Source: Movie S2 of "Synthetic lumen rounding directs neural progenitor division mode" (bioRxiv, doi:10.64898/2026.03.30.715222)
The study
The authors grow cerebral organoids from human induced pluripotent stem cells (iPS(IMR90)-4 line) carrying Shroom3, a regulator of apical constriction, fused to a DHFR destabilisation domain. The fusion protein is degraded unless the small molecule trimethoprim (TMP) is added. They ask how tissue geometry relates to the behaviour of neural progenitors, which divide at the apical surface facing the lumen.

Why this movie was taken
To watch cell divisions live in day 12 organoids. Four panels: top row, two Control organoid views (no TMP); bottom row, two Shroom3 ON views (10 µM TMP from day 8). Grey signal is SiR-tubulin (microtubules, including mitotic spindles), imaged by confocal microscopy. White arrows, added by the authors, mark mitotic spindles; the number beside each is the cleavage plane angle to the lumen surface, in 15° classes (0° parallel, 90° perpendicular). The printed clock runs from 0 to 190 min; frame interval not stated. Scale bar 10 µm in each panel; its drawn length differs between panels.

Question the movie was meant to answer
How are the cleavage planes of dividing cells oriented relative to the lumen surface in Control and Shroom3 ON organoids?

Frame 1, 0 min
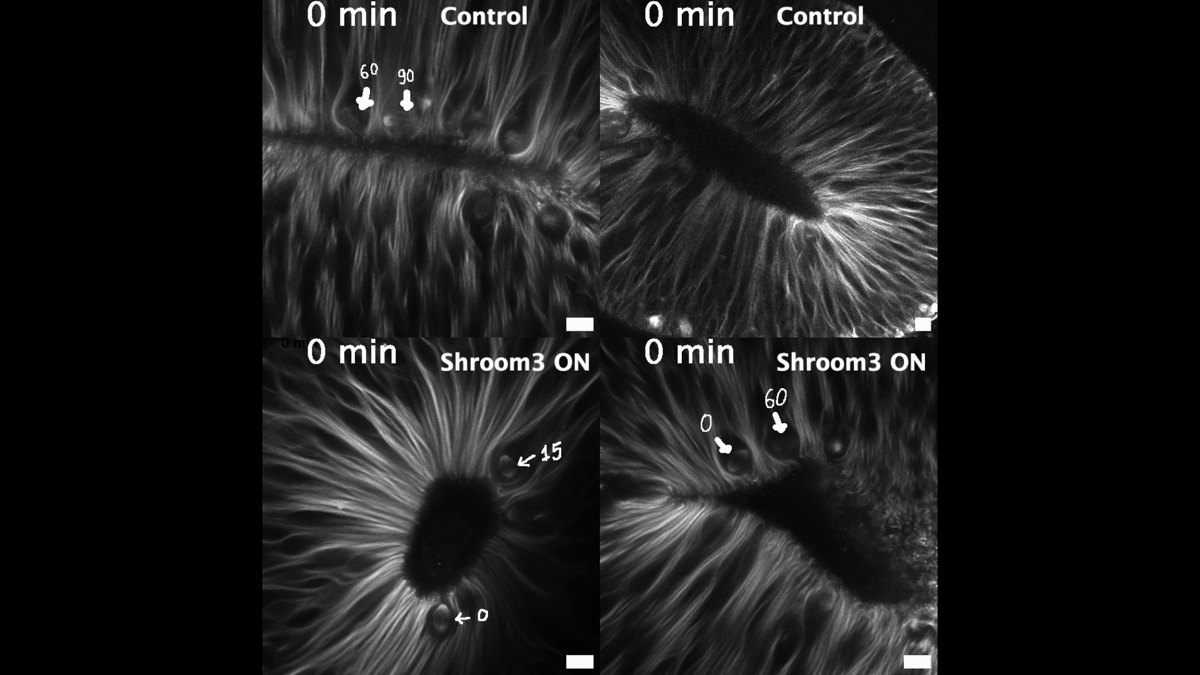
Each organoid wall is a pseudostratified neuroepithelium. Neural progenitors stretch from a narrow apical end at the lumen to the basal side, and SiR-tubulin shows the microtubule bundles running along that axis, in one Control view almost to the organoid's outer edge. In neuroepithelia generally, nuclei move to the apical surface for mitosis, where the cell rounds up and rebuilds its microtubules into a spindle. The spindle axis sets the cleavage plane: a spindle lying along the lumen gives a plane near 90°, leaving both daughters at the surface, whereas an upright spindle gives a plane near 0°, with one daughter apical and the other basal. Shroom3 normally recruits Rho kinase to apical junctions, driving actomyosin constriction. TMP has stabilised the fusion for four days, so the experiment asks whether altered tissue geometry accompanies altered division orientation.

At the start, progenitors in both conditions are polarised and already dividing: rounded cells sit beside the lumen, parting their neighbours' microtubules. The marked Control spindles are classed 60° and 90°; the Shroom3 ON ones 0° and 15° in one organoid, 0° and 60° in the other. Beside the compact Shroom3 ON lumen, the 0° cell has a clear upright metaphase spindle about 8 µm long, as its class implies. The 15° cell does not match its class yet: its spindle lies closer to the lumen edge than to the radial axis, which would predict a plane nearer 65°. A printed class may therefore not be the angle at that moment, because spindles can rotate before anaphase. Lumens are slit-like or elongated in Control, while one Shroom3 ON lumen is compact, with fibres converging on it. Six spindles cannot establish a difference.

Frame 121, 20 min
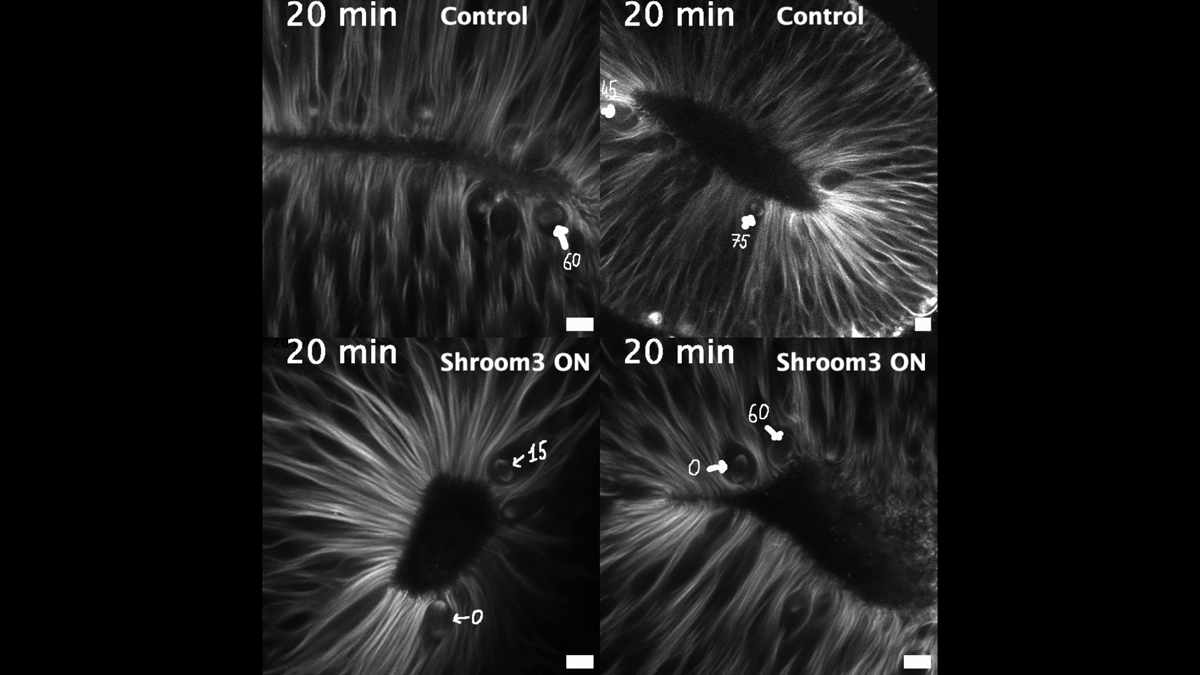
Progenitors complete divisions at the lumen in both conditions. The first two marked Control spindles, classed 60° and 90°, turn over quickly: by 10 min the 90° cell holds only a thin tubulin strand where its spindle lay, and by 20 min both sites carry long microtubule bundles again, probably interphase arrays rebuilt by the daughters, although drift out of the optical plane could look similar. Across that lumen, a cell already rounded at the start now carries a spindle classed 60°. The other Control organoid contributes divisions classed 45° and 75°.

In the compact-lumen Shroom3 ON organoid, the lower 0° cell enters anaphase. Its upright spindle, steady at about 8 µm to 10 min, lengthens to about 11 µm by 20 min as the poles part, one toward the lumen and one basally, so an apical and a basal daughter are being set up. All four marked Shroom3 ON cells keep their labels, but the 15° spindle still lies well away from the radial axis, at roughly 65°, so an unchanged label does not show that a spindle already sits at that angle.

Control classes so far span 45–90°, against 0°, 0°, 15° and 60° in Shroom3 ON. That contrast is suggestive but rests on nine chosen cells.

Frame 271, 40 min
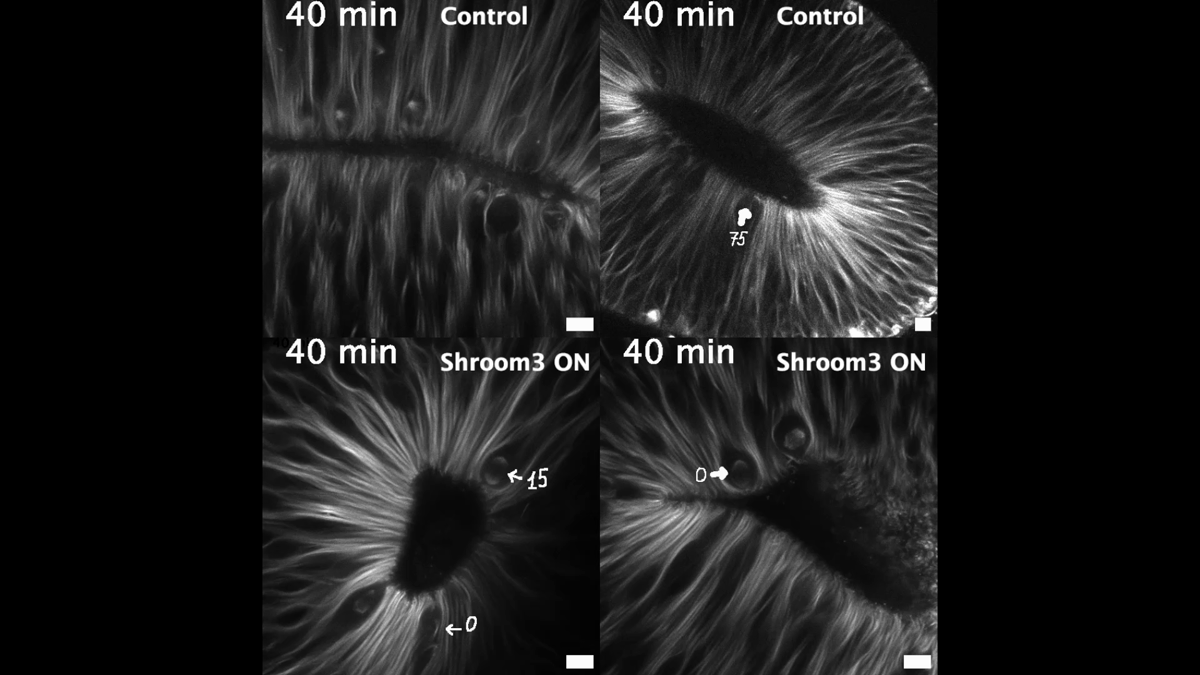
A Shroom3 ON progenitor divides into stacked apical and basal daughters. In the 0° cell beside the compact lumen, the poles are about 14 µm apart by 30 min and joined by a tubulin bundle pinched in the middle. By 40 min a bright midbody-like streak and a thin transverse line lie between an apical and a more basal dark profile, as expected in late cytokinesis. Its 15° neighbour turns its spindle by about 45° between 20 and 40 min, from lying near the lumen edge to pointing along the radial axis, and the two poles then part. Its class therefore describes the anaphase axis, not a stable orientation. The 0° cell in the other Shroom3 ON organoid keeps an upright spindle throughout.

Near it, the 60° label is gone by 30 min. A different rounded cell just basal to that site carries a compact tubulin focus that becomes a spindle by 40 min. Another cell has rounded beside the compact lumen.

In Control, the 45° label is gone by 30 min. The 60° cell becomes a two-lobed profile crossed by tubulin strands by 40 min, and the 75° cell two side-by-side profiles, so both are probably in cytokinesis. Across the slit-like lumen from the former, two rounded cells hold bright tubulin foci, one since 20 min, probably as centrosomes gather microtubules. No new angles are added, so the comparison still rests on nine cells.

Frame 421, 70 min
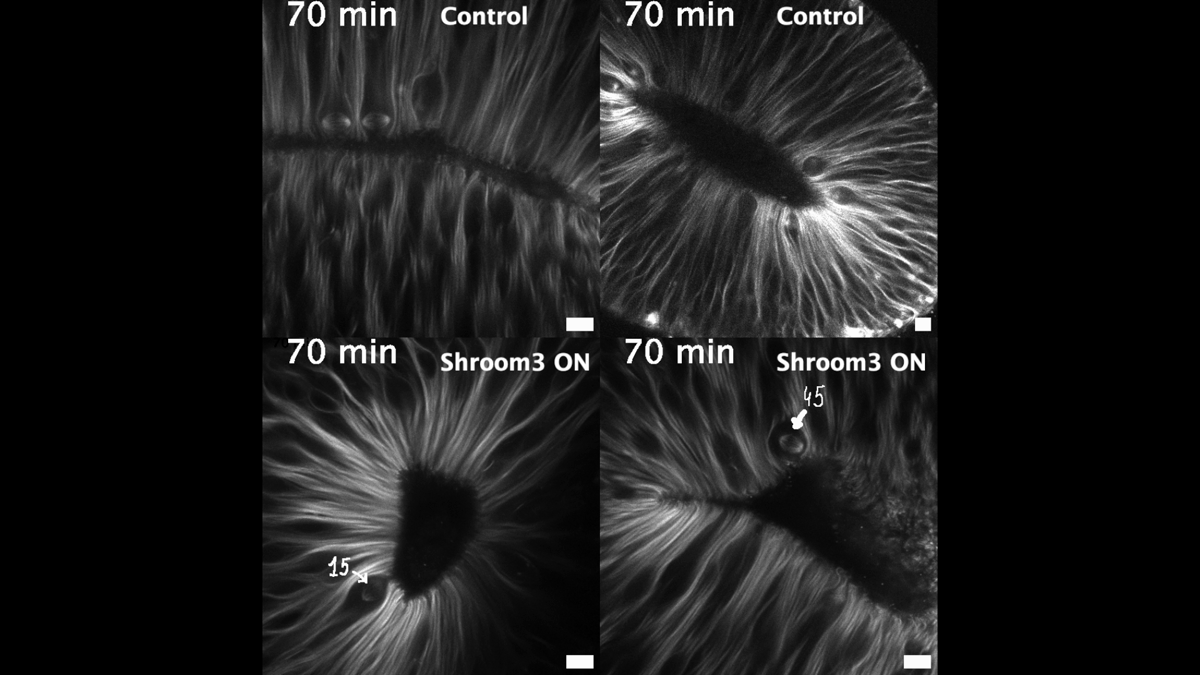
Control progenitors build spindles and rotate them into the plane of the epithelium. At 50 min two neighbours beside the slit-like lumen each hold two separated tubulin foci, duplicated centrosomes stacked steeply toward the lumen, on an axis that would give planes of only about 10–35°. By 70 min both cells carry lens-shaped spindles lying along the lumen, predicting planes near 90°, so the spindles turned more than 50° within 20 min. In other epithelia, cortical pulling on astral microtubules drives such turns; nothing here reports the force. The authors give no class yet. A third neighbour keeps a single focus. The 75° label is gone by 50 min in the other Control organoid, and new rounded cells gather near both lumen tips.

In Shroom3 ON, the other upright 0° spindle enters anaphase at 60 min: its basal tubulin cap moves farther from the lumen, and by 70 min a midbody-like streak sits within a radially elongated cell, so its division plane stayed shallow. The first 15° cell, in telophase at 50 min, leaves an apical round profile bounded basally by a transverse tubulin strand. The newly rounded cells are classed 15° and 45°. The 45° spindle swings, lying more nearly along the lumen at 40–50 min, then tilting away from it by 60 min and only partly returning.

Shroom3 ON spans 0–60° in six cells, against 45–90° in five Control cells: shallower overall, but overlapping.

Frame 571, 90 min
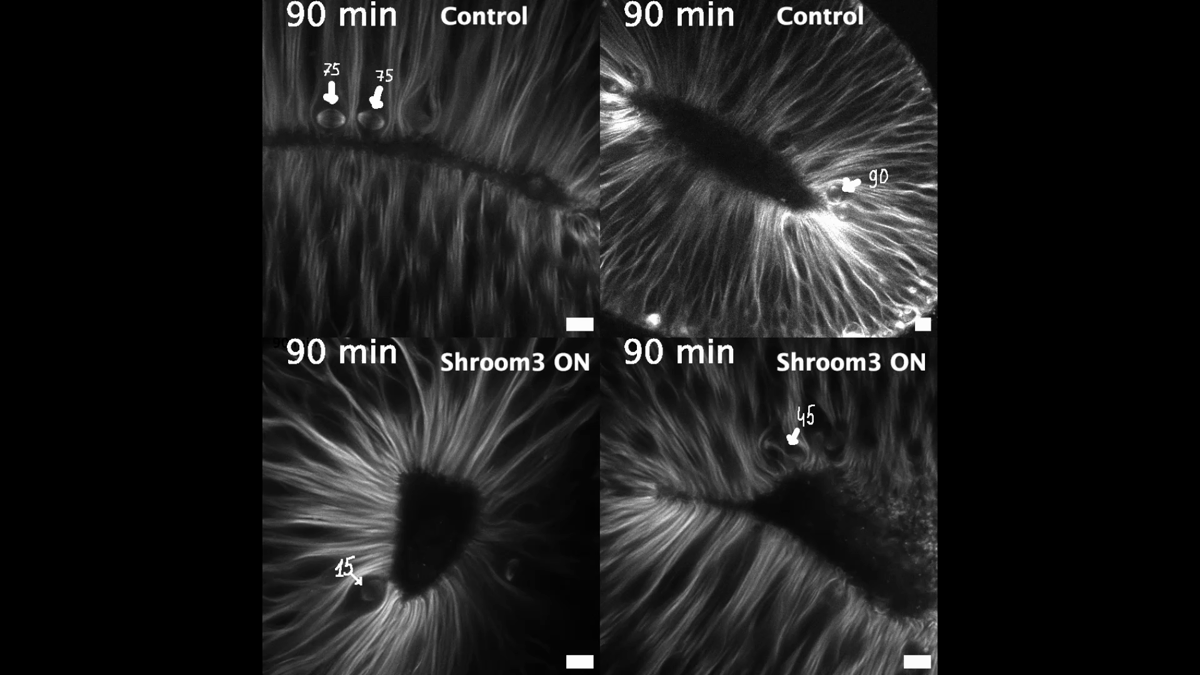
Control progenitors hold their spindles along the lumen through metaphase. The two neighbouring spindles are classed 75° by 80 min and keep that class, confirming the steep planes their shape predicted once rotation was over. Beside them, a large oval profile moves several micrometres toward the lumen while the spindles barely shift, so this is probably a nucleus completing its apical migration before mitosis. At the other organoid's lumen tip, the first rounded cell has faded by 80 min. The second, nearer the tip, becomes a round mitotic cell and is the one classed 90° at 90 min, while a third beside it already holds two tubulin foci.

In Shroom3 ON, the 15° cell keeps its class. The 45° cell divides: its poles separate obliquely at 80 min, and by 90 min two dark profiles lie side by side, joined by an S-shaped tubulin band, as in telophase. The measured anaphase axis gives a plane of about 40°, matching the class. Both daughters lie near the surface, one somewhat more basal, so an oblique plane does not strand either far from the lumen at first. Another rounded cell follows beside it. A new tubulin-bright cell appears across the compact lumen, where two foci at 80 min become a small spindle by 90 min, still unclassed.

Control now has eight classed cells, still 45–90°, against six at 0–60°. The contrast strengthens, but neighbouring cells are not independent samples.

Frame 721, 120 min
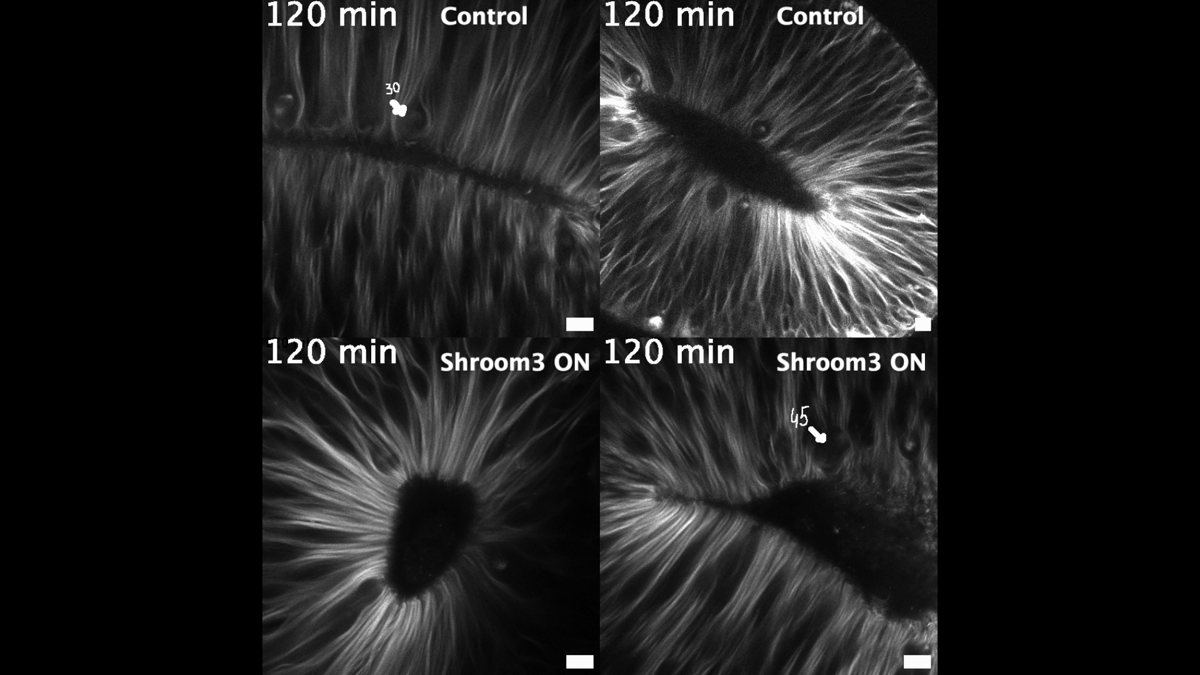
Control and Shroom3 ON progenitors now divide in contrasting geometries. The two 75° Control cells reach anaphase together at 100 min, the clearer spindle stretching from about 9 to 11–12 µm along the lumen. By 110 min tubulin bands run along the surface at both sites, and by 120 min their labels are gone and paler profiles remain, so both daughters of each division probably start at the surface. In the compact-lumen Shroom3 ON organoid, the 15° cell does the opposite. After an hour with its class, it stretches away from the lumen at 100 min as its basal tubulin cap moves outward, and at 110 min a thin bundle runs between an apical round body and a basal one. The label then disappears.

In the other Shroom3 ON organoid, the divided 45° cell shows paired profiles at 100 min, its rounded neighbour is then classed 45°, and another cell rounds up farther along from 110 min with a bright tubulin focus.

The large oval Control cell that approached the lumen is classed 30° by 110 min, so Control spindles can also tilt strongly. At the other Control lumen tip, the 90° label moves at 110 min to the adjacent cell that held two foci earlier, most likely a second 90° division, and is gone by 120 min. New rounded cells have appeared along both sides of that lumen.

Control now spans 30–90° in about ten cells, and Shroom3 ON 0–60° in seven: more overlap, though only Shroom3 ON has 0–15° divisions.

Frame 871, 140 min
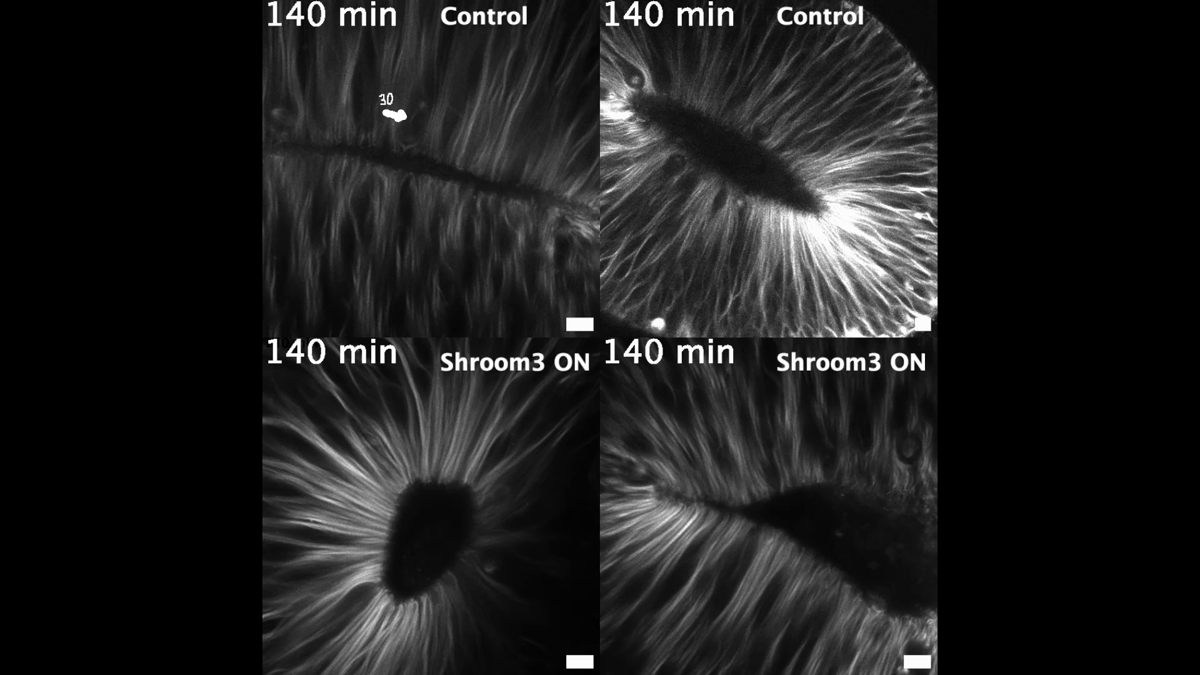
A strongly tilted Control division appears to be completed, while other progenitors enter and leave mitosis at the apical surface in both conditions. The cell classed 30° keeps its class from 110 through 140 min, but it does change: at 130 min faint tubulin caps lie at opposite ends of a cell stretched away from the lumen, and at 140 min a basal tubulin focus and a thin slanting strand lie above a rounded apical profile. This probably marks telophase, with one daughter more basal, although the signal is faint. Another Control cell beside the same lumen, farther along, has been rounded since 120 min, when it held two tubulin foci, and stays mitotic but unclassed.

Along the other Control lumen, a rounded cell with a tubulin focus is no longer distinct by 140 min. On the opposite side, one round profile narrows radially, perhaps a cell returning to its elongated interphase shape, while another rounds up at 130 min and then gains tubulin signal, probably preparing a spindle.

In Shroom3 ON, the 45° label is gone by 130 min. In its rounded neighbour farther along, the bright focus of 120–130 min spreads into a broad spindle-like mass by 140 min, still unclassed, and a tubulin-bright cell remains beside the compact lumen. Another rounded profile emerges near the narrow end of the other lumen. No new angle is assigned, so the comparison is unchanged.

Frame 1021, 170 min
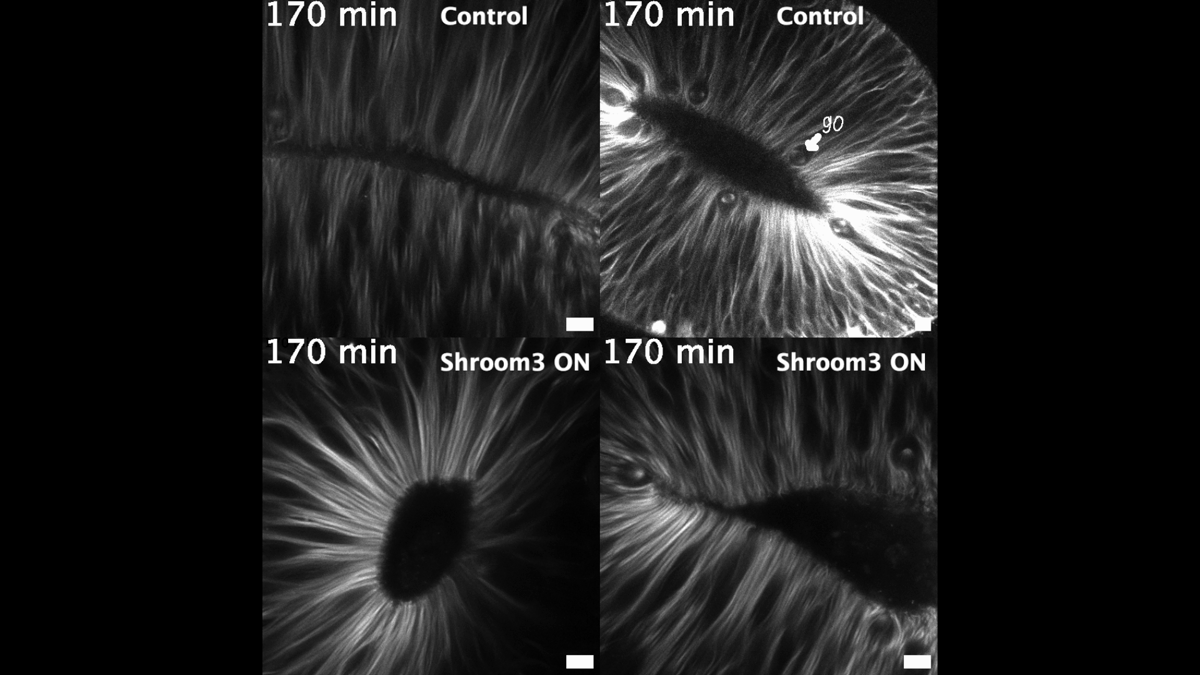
Control progenitors enter mitosis in a new wave along one lumen, and another steep division is classed. A cell rounds up near the lumen tip by 150 min, keeps its place and is classed 90° at 170 min. At the tip itself, a tubulin-bright cell body moves toward the lumen between 150 and 160 min, consistent with apical nuclear migration, and its single focus is then seen as two, probably separated centrosomes. On one flank, two neighbouring cells hold foci at 160 min. The dimmer one is lost by 170 min, while the brighter one resolves into a short spindle with two poles along the lumen, which predicts a steep plane, though it is unclassed. Other cells round up on the far flank. At the opposite lumen tip, a cell that has been round and tubulin-rich since about 70 min finally loses its signal by 170 min, so some Control mitoses are very slow or stalled. In the other Control organoid, the 30° label is gone by 150 min.

In Shroom3 ON, the cell rounded near the narrow lumen end gains concentrated tubulin, probably a spindle. The round cell farther along persists, with a tubulin crescent on its basal side from 150 min, perhaps one pole of an upright spindle. The tubulin-bright cell beside the compact lumen fades.

Control now spans 30–90° in about eleven cells. Shroom3 ON, with nothing newly classed, stays at 0–60° in seven.

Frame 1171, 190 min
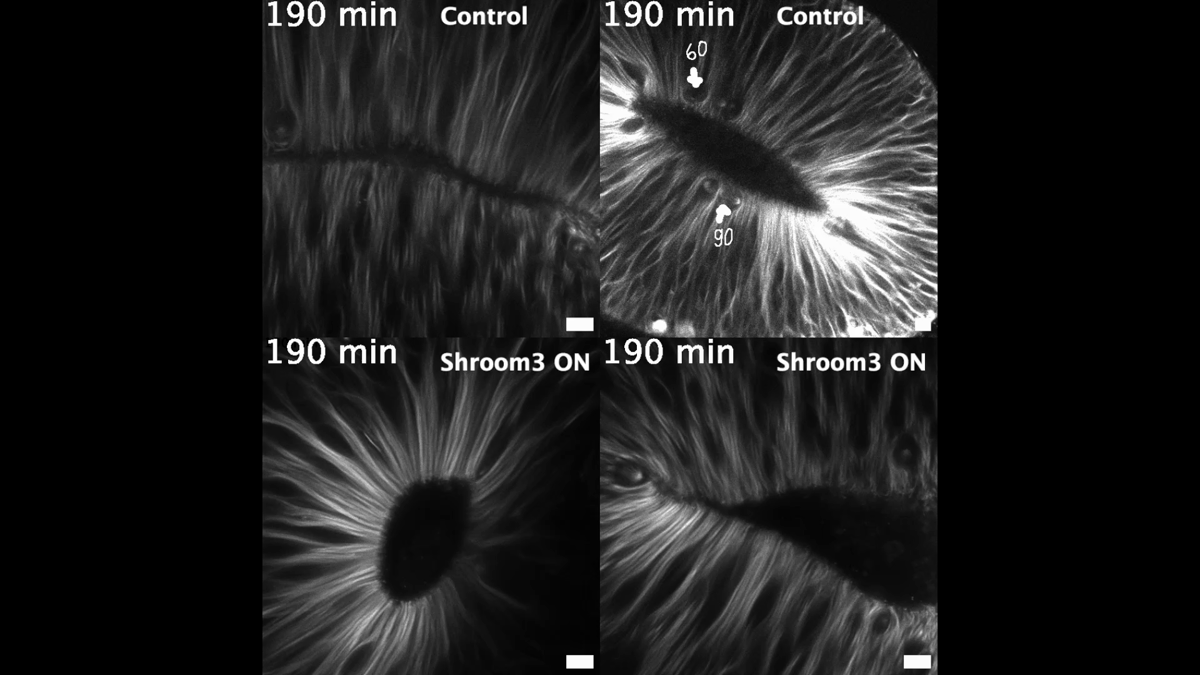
Control progenitors carry out more steep divisions and bring further cells into mitosis. The 90° cell near the lumen tip keeps its class through 180 min and is gone by 190 min, probably through mitotic exit. Two rounded cells that had been assembling spindles on opposite flanks are classed 60° and 90° by 180 min and hold those classes. The 90° one, whose poles already lay along the lumen, roughly doubles its pole separation by 190 min with one pole bright at each side, so it is probably in anaphase, about 30 min after its bright foci appeared. The second round profile beside it was already there before the poles parted, so it is a neighbour entering mitosis rather than a daughter. At the tip, the paired tubulin masses move apart and then lose their sharp outline, perhaps another division. In the other Control organoid, a cell rounds up at the far lumen end with a bright tubulin body, and one rounded since 120 min is still unresolved.

In Shroom3 ON, the cell at the narrow lumen end and the one farther along keep their concentrated tubulin, unclassed. Another rounded cell lies on the opposite wall, and the compact lumen shows no clear mitosis.

The final tally is about 11 of 13 Control cells at 60–90°, against one of seven in Shroom3 ON. Stabilised Shroom3 thus accompanies shallower planes, perhaps through altered apical geometry, but this selected sample covers only two views per condition and follows no daughter fates.

